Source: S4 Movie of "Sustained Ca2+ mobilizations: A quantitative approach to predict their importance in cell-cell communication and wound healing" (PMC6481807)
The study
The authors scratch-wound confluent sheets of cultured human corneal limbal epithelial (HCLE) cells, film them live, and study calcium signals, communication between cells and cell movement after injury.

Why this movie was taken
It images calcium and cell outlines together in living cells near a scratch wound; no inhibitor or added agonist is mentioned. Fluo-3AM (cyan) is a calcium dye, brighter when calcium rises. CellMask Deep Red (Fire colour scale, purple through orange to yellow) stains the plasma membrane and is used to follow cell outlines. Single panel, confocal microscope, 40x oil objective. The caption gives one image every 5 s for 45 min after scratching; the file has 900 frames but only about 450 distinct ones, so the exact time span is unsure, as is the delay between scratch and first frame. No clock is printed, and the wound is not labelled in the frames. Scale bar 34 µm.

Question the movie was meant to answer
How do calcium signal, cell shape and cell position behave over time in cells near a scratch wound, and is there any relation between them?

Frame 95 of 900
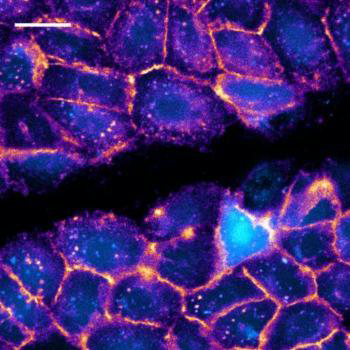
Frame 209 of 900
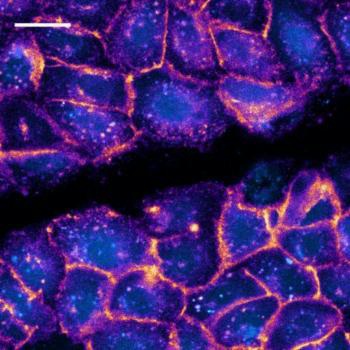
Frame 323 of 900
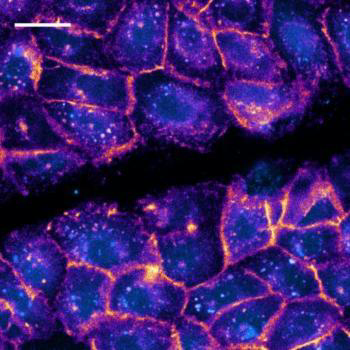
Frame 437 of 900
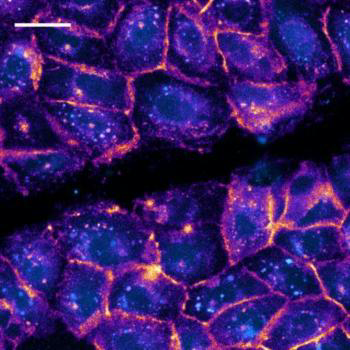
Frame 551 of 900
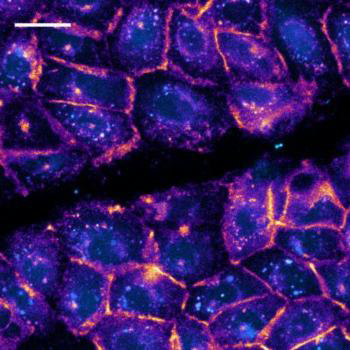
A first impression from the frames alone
A second-row cell becomes the advancing cell minutes after its calcium spike. Seen: this cell surges in Fluo-3 near frame 95, clears, and then, with Fluo-3 low, replaces a concave gap-facing border with a broad speckled fringe. The front and nucleus advance mainly from frame 209 to 551 while most margin cells barely move. Inference: calcium may act with a delay of minutes, for instance through adhesion turnover or Rac/Rho state, so comparing calcium and motion at the same moment would miss it. A small projection already existed before the spike, so the cell may have been committed to moving beforehand.

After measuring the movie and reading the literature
Wound cell advances shortly after calcium flash
One cell beside a scratch wound flashes with calcium and a few minutes later its border starts to advance into a faint neighbour's place; the paper already pictures this same cell, and one filmed case cannot show that the flash causes the move.

Whether the calcium flash causes the move was not tested and cannot be here: there is no calcium block, no uncaging and no second usable movie. What follows is one cell in one movie.

After a scratch, corneal epithelial cells show a first calcium wave and then scattered later flashes. The chosen lower-margin cell begins to brighten near frame 51, peaks at frame 97 at about five times its earlier level and is nearly back by frame 121. Its concave border holds roughly still from frame 20 to 125, then advances about 30 px (some 18 um) until near frame 550. Breakpoint is frame 139, or 111-143 in single columns; the loosest threshold gives 193, with tracking jumps. Drift is under a pixel.

The first account needs correcting. Border movement starts 14-46 file frames after the peak, not at frame 209: about 1-4 min if Fig 4 labels set the clock, half that by the caption. The cell was not fully behind the margin; its left projection already touched the gap and moved fastest before the spike. Its notch holds a dim, faintly outlined body whose uncovered area shrinks from 1606 to 561 px between frames 121 and 551. Whether the cell covers this body or the body withdraws is not resolved, and that it is damaged is inferred.

Counts do not favour a rule. Among 18 hand-picked cells, 1 of 6 with a late calcium peak moved its nuclear region at least 3 px toward the gap afterwards, against 5 of 12 without one, over similar but not identical windows. On the other side, the right neighbour flashed at frame 101 and its outer front later advanced by some 15 px, though its nuclear region did not. Front movement therefore leaves a causal role open. S1 gave four events in two cells, too few to decide; S6 and S7 cannot test it.

The paper already shows this very cell. Fig 4A-B outlines it in red as the 'active' example, bright first and reshaped later, and the text ties calcium to the onset of motility. What is left is a measured lag in one cell. One caution: the yellow 'inactive' cell was very bright in the movie's first frames. Fly epidermis shows lamellipodia minutes after a calcium wave, and free space alone can start leading-edge movement.

My reading (about 55%): a cell already at the gap spreads into space given up by a weak neighbour, after an ordinary flash that need not cause it. Delayed calcium action stands at about 25%, a common trigger at 15%, artefact at 5%. A fair test would score border onset against spikes in many cells, with a viability dye and z-stacks.

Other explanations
1) Delayed causal calcium effect (about 25%). For: spike 97, onset 111-143; the right neighbour spikes at 101 and its apparent outer front, still at y 170-172 in frames 45-125, reaches 161 by 435 and 154-156 by 885 at x=302-308, so up to 2 of 6 late-peak cells advance a border afterwards. This goes against my earlier statement that this neighbour did not advance; its nuclear region moves only 0.6 px. In fly epidermis lamellipodia follow a calcium wave by minutes (PMC9076686). Against: cell selected because it moved; the 1 of 6 versus 5 of 12 nuclear count; the upper-left cell with a very large first signal (about 205-220) has a fixed front, 164 to 164. First-wave signal is not decisive either way: other first-wave cells (margL, topR) do advance fronts.
2) Common cause (about 15%): ATP, tension or loss of the neighbour triggers both. For: Fluo-3 already ramps from frame 51. Untested.
3) Artefact (about 5%): drift, focus, threshold, bleed. Two of three thresholds agree and it is plain by eye; single plane, so focus cannot be excluded for the speckled fringe. Passive pushing from behind is weak: row-3 points move 1.5-4 px.

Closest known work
Nearest: PMC6481807 (source, opened): same cell, same pairing; left as new is only a measured onset lag in 1 cell and the dim body in front of it. PMC9076686 (opened): fly epidermis, calcium wave within 20 s, lamellipodia maximal 5-10 min after wounding, delayed in rows further back; same order and timescale, but laser wound in vivo, with a calcium-regulated actin cross-linker. PMC3167843 (opened): free space alone is sufficient for leading-edge movement; cell lysate and ROS did not restore rear movement, they reduced it; supports the space rival. PMC9117764 (opened): HCLE, P2X7, P2Y2 or pannexin-1 inhibition reduces closure; no single-cell lag in passages read. PMC8295002, PMC10778404 (abstracts only): related corneal signalling.

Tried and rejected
Claim withdrawn: 'slides under or over the damaged neighbour' (40 cannot separate covering from shrinking). Claim withdrawn: 'no membrane outline' on that body (faint outline). Claim narrowed: right neighbour 'does not advance' is true for its nuclear region only. First focal calcium ROI (y=272) misplaced; redone. Gap-front tracker failed at x=190, 205 and 295-330; not used there, and the right-neighbour front was measured separately. S1 event-triggered displacement: mean -0.11 px versus time-shuffled -0.12 +/- 0.21, p=0.49; imposed +1 px recovered, but 4 events in 2 cells are too few for a negative; controls there moved +0.18 px. Threshold-30 breakpoint (193) is against the early onset; set aside because of tracking jumps.

